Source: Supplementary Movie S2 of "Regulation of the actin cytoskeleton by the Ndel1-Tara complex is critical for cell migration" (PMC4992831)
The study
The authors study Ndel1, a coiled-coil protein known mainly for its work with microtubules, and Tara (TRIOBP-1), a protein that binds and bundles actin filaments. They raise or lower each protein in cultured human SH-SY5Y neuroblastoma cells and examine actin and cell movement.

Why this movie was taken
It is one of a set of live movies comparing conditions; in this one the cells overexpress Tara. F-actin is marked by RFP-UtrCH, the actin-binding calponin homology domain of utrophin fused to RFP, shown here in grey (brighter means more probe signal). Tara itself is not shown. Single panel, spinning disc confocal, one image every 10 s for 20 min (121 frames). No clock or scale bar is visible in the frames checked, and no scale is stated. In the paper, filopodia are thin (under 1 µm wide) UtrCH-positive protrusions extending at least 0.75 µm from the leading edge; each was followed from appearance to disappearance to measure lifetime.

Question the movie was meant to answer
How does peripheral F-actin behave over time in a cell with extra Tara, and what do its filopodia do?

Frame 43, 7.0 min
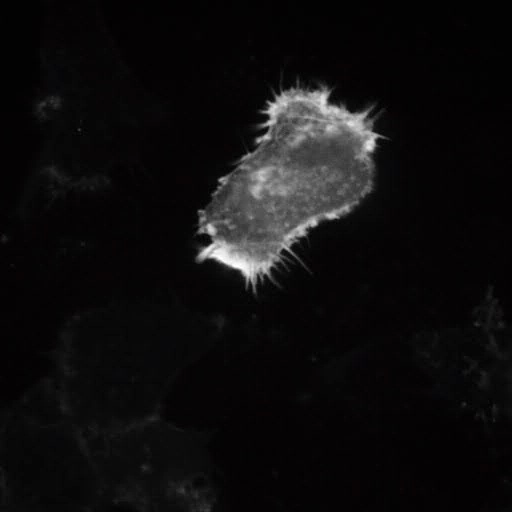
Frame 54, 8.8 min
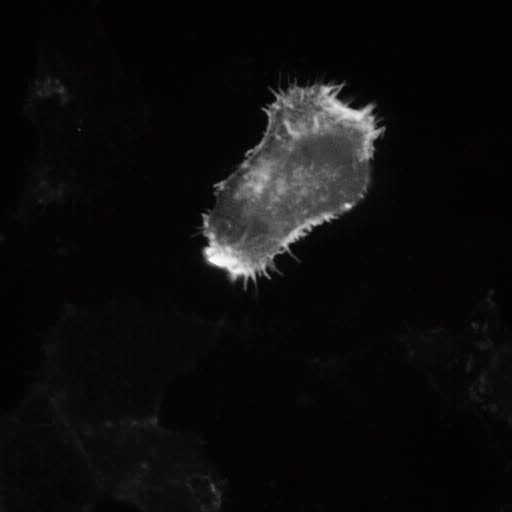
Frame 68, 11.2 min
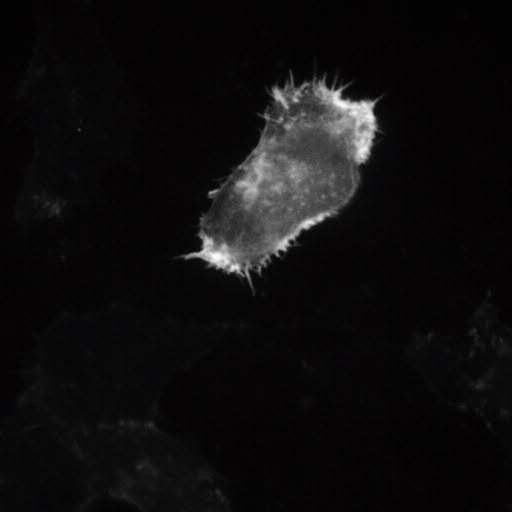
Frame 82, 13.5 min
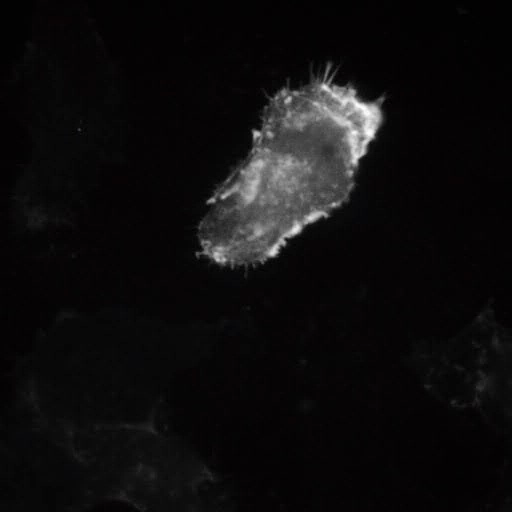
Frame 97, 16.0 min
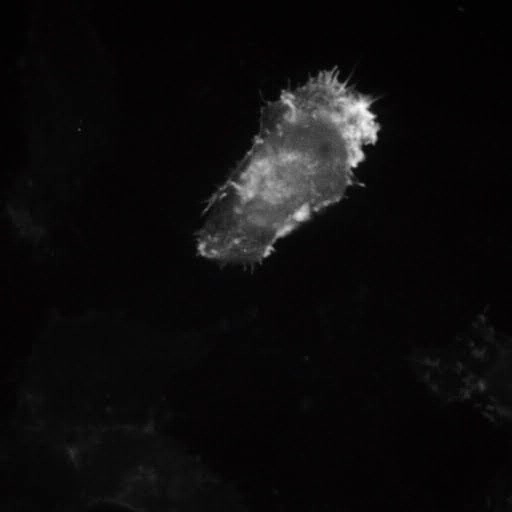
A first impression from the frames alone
Dense F-actin rises at one pole shortly before it falls at the other. Seen: the shoulder band thickens from about 8-10 min and the lower corner loses its dense patch from about 9 to 13.5 min, after which the cell is narrower and has one dominant front. Inference: competition between fronts for actin monomers, Rac activity or membrane tension could break the two-pole symmetry. The order (shoulder first) argues against released monomers being the initial trigger.

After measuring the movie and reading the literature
One cell loses one of two actin fronts
In 1 cell, dense actin built up at one shoulder from about 8 to 12 minutes and was lost at the opposite end from about 9 to 14 minutes, but the two ends had risen together before and faded together afterwards, and whether they compete was not tested.

The tests needed for coupling between the fronts (many cells, z-stacks, Rac or Rho sensors, local Rac activation) cannot be run here. What follows concerns 1 cell and 1 event.

The first reader saw dense F-actin rise at the shoulder of a Tara-overexpressing cell shortly before it fell at the lower pole, and suggested competition between fronts.

The observation holds. Signal well above the cell interior doubles at the shoulder between about 8 and 12 min and almost vanishes at the lower pole between about 9 and 14 min. The shoulder gain is mainly a broader band, and speeds up a slow rise present since the start. Ramp fits put the shoulder onset at 8.0-8.5 min and the lower onset at 8.7-9.0 min, with midpoints 1.2 min apart; the onset lead is narrow. The lower loss is not blur, since fine detail there becomes crisper, nor bleaching, since the interior is flat.

Whether the fronts compete cannot be told. Against it: the poles rise together for six minutes (r = +0.97), oppose each other only from 8 to 14 min (-0.93), then fade together (+0.81). The top edge, next to the shoulder, loses dense actin from 6.7-7.7 min, before the shoulder speeds up, so the argument that shoulder-first excludes released monomers fails. The summed signal is not conserved. For it: the cell ends with one front, and 3 of 12 lead-lag pole pairs reach -0.87 or lower, while only 3.1% of 740 sector pairs from unconnected cells reach -0.85. The cruder best-pair null gives 9 of 30 cell pairings at -0.88 or lower, but 6 of the 9 include this cell; without it, 3 of 20.

None of 5 other movies shows a clear repeat, a weak negative because S4 and S1 offered few pole pairs and S6 and S8 masks include touching cells.

The plainest reading, which is inference, is that separate fronts turned over on their own schedules as the cell polarised. Lamellipodium cycles of about ten minutes are known (PMC3914813). The nearest paper, PMC7153896, says mesenchymal cells on flat surfaces redirect lamellipodia or show several competing ones; only a timed example in another cell type is left as new. Tension and Rac-to-Rho coupling are established in neutrophil-like cells (PMC4900667; PMC13279283).

The source paper's figure for this experiment, Fig. S5, plots filopodium lifetimes and counts; the passages and Figs 4 and 5 viewed do not mention this event. It is real but ordinary.

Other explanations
1. Competition between fronts through membrane tension, Rac/Rho or a shared pool (first reader): about 32%. For: shoulder leads by about 0.5 min at onset and 1.2 min at midpoint; one front at the end; the per-pair correlation is rarer than the cross-cell null; mechanism established in neutrophils (PMC4900667, PMC13279283). Against: joint rise for 6 min and joint decline after 14 min; detrended correlation is as strongly positive at -5 min (+0.76, excess) as negative at +2 min, which slow trends produce; n = 1 event; no tension, Rac, Rho or myosin signal. Competition above a threshold is not excluded.
1b. The limited-pool sub-argument (shoulder-first rules out released monomers as trigger) does not hold: the neighbouring top edge loses dense actin from 6.7-7.7 min, before the shoulder accelerates. That release causes the rise is equally unshown.
2. Focus shift or rounding out of plane as main cause: about 7%. For: single plane; a darker nucleus-like zone becomes clearer late, as in S1 and S6; upper-end detail changes. Against: lower-pole detail rises as it dims. May contribute to the late fade of all zones.
3. Bleaching, scaling or saturation: about 3%. Against: interior flat 8-15 min; neighbouring cells do not fall in step.
4. Tara-specific effect: not testable; 1 Tara-only cell, Tara not imaged. It is compatible with any of the above.

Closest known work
Nearest: PMC7153896 (opened): states that mesenchymal cells on 2D generally redirect existing lamellipodia or have several competing ones, and shows LifeAct kymographs of pole switching. Same: dominant F-actin pole changes. Differs: microlanes, MDA-MB-231 cells, and there one end depolarises before the other repolarises. Left as new here: only one timed example in 1 Tara-overexpressing SH-SY5Y cell with the opposite order.
PMC4900667 (opened): neutrophil protrusion raises tension, which inhibits actin assembly elsewhere; two-site competition simulated. Differs: pathway tested, other cell type.
PMC13279283 (opened): local Rac activation causes Rho activation at the opposite side through tension/mTORC2. Same: front first, opposite end becomes a back. Differs: optogenetic cause and sensors.
PMC3914813 (opened): excitable lamellipodium formation and collapse, about 10 min cycles; a stabilised lamellipodium can take the lead. Fits the simplest reading.
PMC9395190 (opened): mesenchymal cells cycle protrusion/retraction at both ends with competing protrusions.
PMC7663296 (opened at search terms): TRIOBP review; nothing on front competition in the passage returned.
PMC10553818 and PMC7465517: abstracts only.

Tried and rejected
Defocus of the lower pole as main cause (detail ratio rises). Bleaching (interior flat 8-15 min). Simple transfer of a fixed pool from lower pole to shoulder (sum not conserved; lower pole falls after the shoulder accelerates). Steady antagonism (correlation changes sign twice).
Cross-movie null, in full: per sector pair, 3.1% of 740 unconnected pairs reach r <= -0.85 and 0.4% reach <= -0.9. Taking the best pair per cell pairing, 9 of 30 pairings reach <= -0.88, but 6 of those 9 include the main cell, whose trends are steep, and each searches many sector pairs; without the main cell it is 3 of 20. So the null neither proves nor dismisses coupling.
Not done: stage drift was not measured independently (the bright dot is fixed at one pixel, likely a camera hot pixel); no z-stack, sensor or volume marker exists.

